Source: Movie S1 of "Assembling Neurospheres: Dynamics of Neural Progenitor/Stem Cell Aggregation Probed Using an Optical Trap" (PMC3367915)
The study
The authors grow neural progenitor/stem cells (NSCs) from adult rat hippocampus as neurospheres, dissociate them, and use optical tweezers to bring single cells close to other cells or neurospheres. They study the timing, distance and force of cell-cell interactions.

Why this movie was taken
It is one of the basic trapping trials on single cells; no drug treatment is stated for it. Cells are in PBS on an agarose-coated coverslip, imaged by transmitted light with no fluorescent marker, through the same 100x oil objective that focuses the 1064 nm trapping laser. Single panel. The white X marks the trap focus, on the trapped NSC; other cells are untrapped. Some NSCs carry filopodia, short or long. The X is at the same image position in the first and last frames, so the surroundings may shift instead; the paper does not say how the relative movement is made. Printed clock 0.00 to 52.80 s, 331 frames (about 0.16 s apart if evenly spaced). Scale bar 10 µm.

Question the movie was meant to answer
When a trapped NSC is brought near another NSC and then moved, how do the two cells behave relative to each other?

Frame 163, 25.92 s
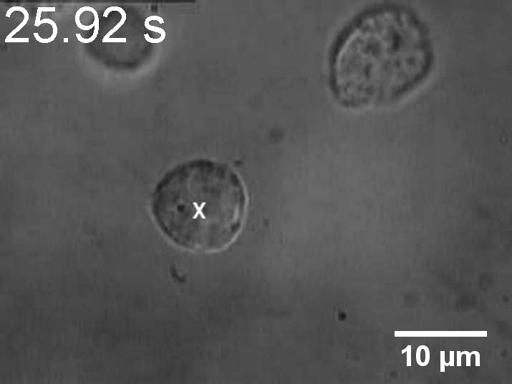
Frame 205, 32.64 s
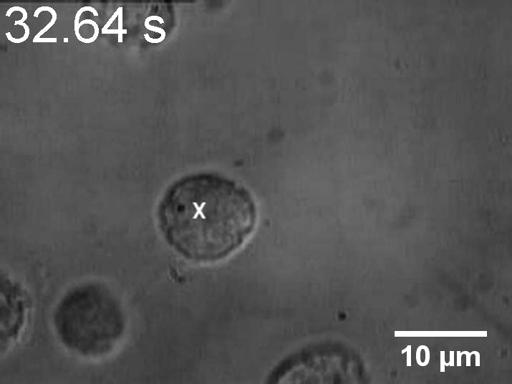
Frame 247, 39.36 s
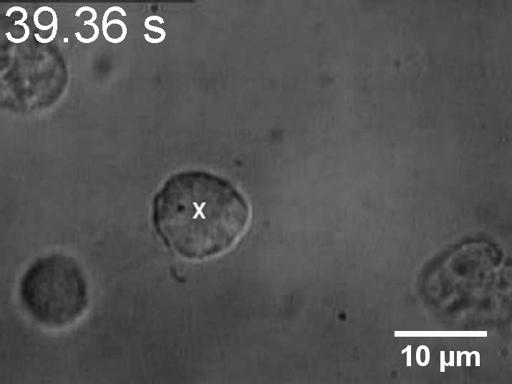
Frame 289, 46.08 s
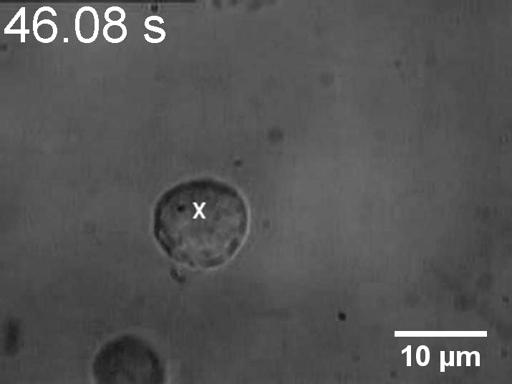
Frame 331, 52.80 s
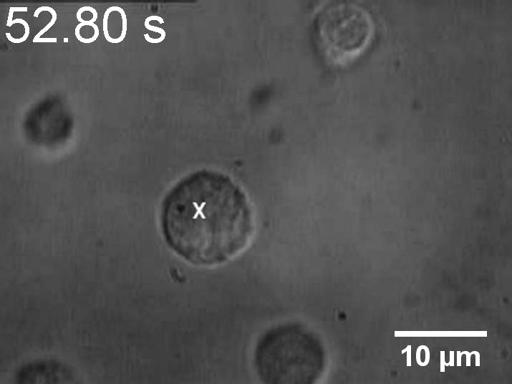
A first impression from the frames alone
Two progenitors become coupled at a distance by one thin strand, while a closer cell on the other side stays free. Seen: after the fast sweep near 28 s the smaller cell stops 6-7 µm away, edge to edge, where the trapped cell's filopodium had pointed. A faint line then spans the gap. The smaller cell lags behind the chamber and later circles at a nearly constant centre distance. The oval cell, only 2-3 µm away on the opposite side, leaves freely. Established: filopodia can make contact before cell bodies do. Inference: the reach and direction of one long filopodium, rather than body distance, decided which neighbour was captured, so cells with filopodia would have a larger and direction-dependent capture radius. This is one event, and the touching itself was not resolved.

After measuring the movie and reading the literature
Filopodium ties one neighbour, closer cell leaves free
In one filmed encounter, a laser-held neural stem cell becomes tied by a thin filopodium to a small cell about 7 µm away while a nearer cell on its other side leaves freely; the tying itself is the event that the source paper already shows.

This is one encounter, and two tests the wider claim needs cannot be run: repeated presentation of filopodium versus bare membrane at matched distance, and resolving the actual touch.

The trapped progenitor carries a long faint filopodium before it meets anything. Its ridge stands out at bearings of 114 to 140 degrees from frame 95 to 175. A fast sweep near 28 s then brings a small round cell to its left and an oval cell to its right. During the sweep these two keep their spacing to within about 6 pixels over some 160, so the small cell was not yet held.

After arrival the small cell lies about 7 µm away, edge to edge, and the oval cell about 3.2 µm. The strand now points left, about 42 degrees from where it pointed before. When the chamber moves again, the oval cell and a granular bystander travel 61 px each by frame 194, the small cell 48; by frame 202 it is 161 and 164 against 122. So the small cell is held and the oval is not. Unlinked cells slip by 2-5 px, with blurred excursions of up to 20, so the first frames of lag alone are not decisive, and strand contrast is not significant at frames 189-197. The later record is: in 100 tracked frames between 220 and 324 the small cell stays 17.9 ± 0.4 µm from the trapped one, centre to centre, while its bearing swings by more than 100 degrees, with a dark ridge in the gap (z down to -7.4). The gap is not fixed from the start; it widens from 6.7 to 8.4-9.8 µm. A filopodial tether explains this best (about 92%); adhesion at the tip and load-bearing are inferred.

The linkage is already published. Figure 4 of the source paper is this encounter, with the oval cell drawn and left behind; Figure 3A shows a similar bridge. Figure 14 plots attachment at up to 10-12 µm, and the text attributes long range to filopodia and gives less than 0.3 µm after Cyt-D. A bare cell 3 µm away would therefore not be expected to stick.

What I did not find stated is that direction matters. Here that rests on one captured and one free cell. The oval cell may have differed in height, adhesiveness or identity, or stayed too briefly. None of five other movies presents two neighbours; S3 shows adhesion across a body gap, and Cyt-D in S8 shows no lasting link. The nearest other paper opened, PMC6689027, concerns beads on filopodium tips, not neighbouring cells.

The observation is real, with corrections; the general claim about capture radius is known in reach and untested in direction.

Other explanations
1) Slip or hydrodynamic entrainment of a loosely resting cell: about 3%. For: small slip when unlinked, with short blurred excursions. Against: 39 px sustained lag by f202, strand, and bounded distance for over 15 s. 
2) Strand attached before 28 s: about 2%. Against: stable D-O offset in the 160 px sweep. 
3) Strand comes from D alone: about 3%. Against: T carried it earlier. A short process on D contributing to the link cannot be excluded. 
4) For the oval cell staying free: lower adhesiveness, different height or identity, or too short a stay, rather than strand direction. None excluded; no test possible in one event.

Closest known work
PMC3367915 (opened; source and nearest): same movie, same link, same bridge, plus distance and contact-time histograms. Left over: the comparison with the oval neighbour and the idea of direction, n = 1. PMC6689027 (opened, passages only): fibronectin beads set on HeLa filopodium tips by optical tweezers attach in about 20-30 s and stay on when the trap is off; bead to filopodium, no cell-cell capture or choice of neighbour. PMC12196108 (opened, passages only): tweezers protocol for minimum contact time of leukaemia/lymphoma cells on stromal cells, body contact. PMC4474963 (not opened, abstract opening only): simulated tethering of neutrophils with pseudopods.

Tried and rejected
Segmentation centroid merged the small cell with its halo and neighbour; replaced by disc matching with overlays. Tracks rejected: D at f308, f328-331; G after f117 in the control. Ridge control at f181-186 unusable because it falls on cell edges. Oval-gap profiles at -12 and -8 degrees locked onto the oval cell's interior and were dropped. Claim of load transfer within 2 s weakened after the unlinked control. T shifted about 10 px right during f180-198; a push by the filopodium was considered and not claimed. No near-identical consecutive frames; the brightness jump at f51-54 is far from the event. Not possible here: filopodium versus bare membrane at matched distance.

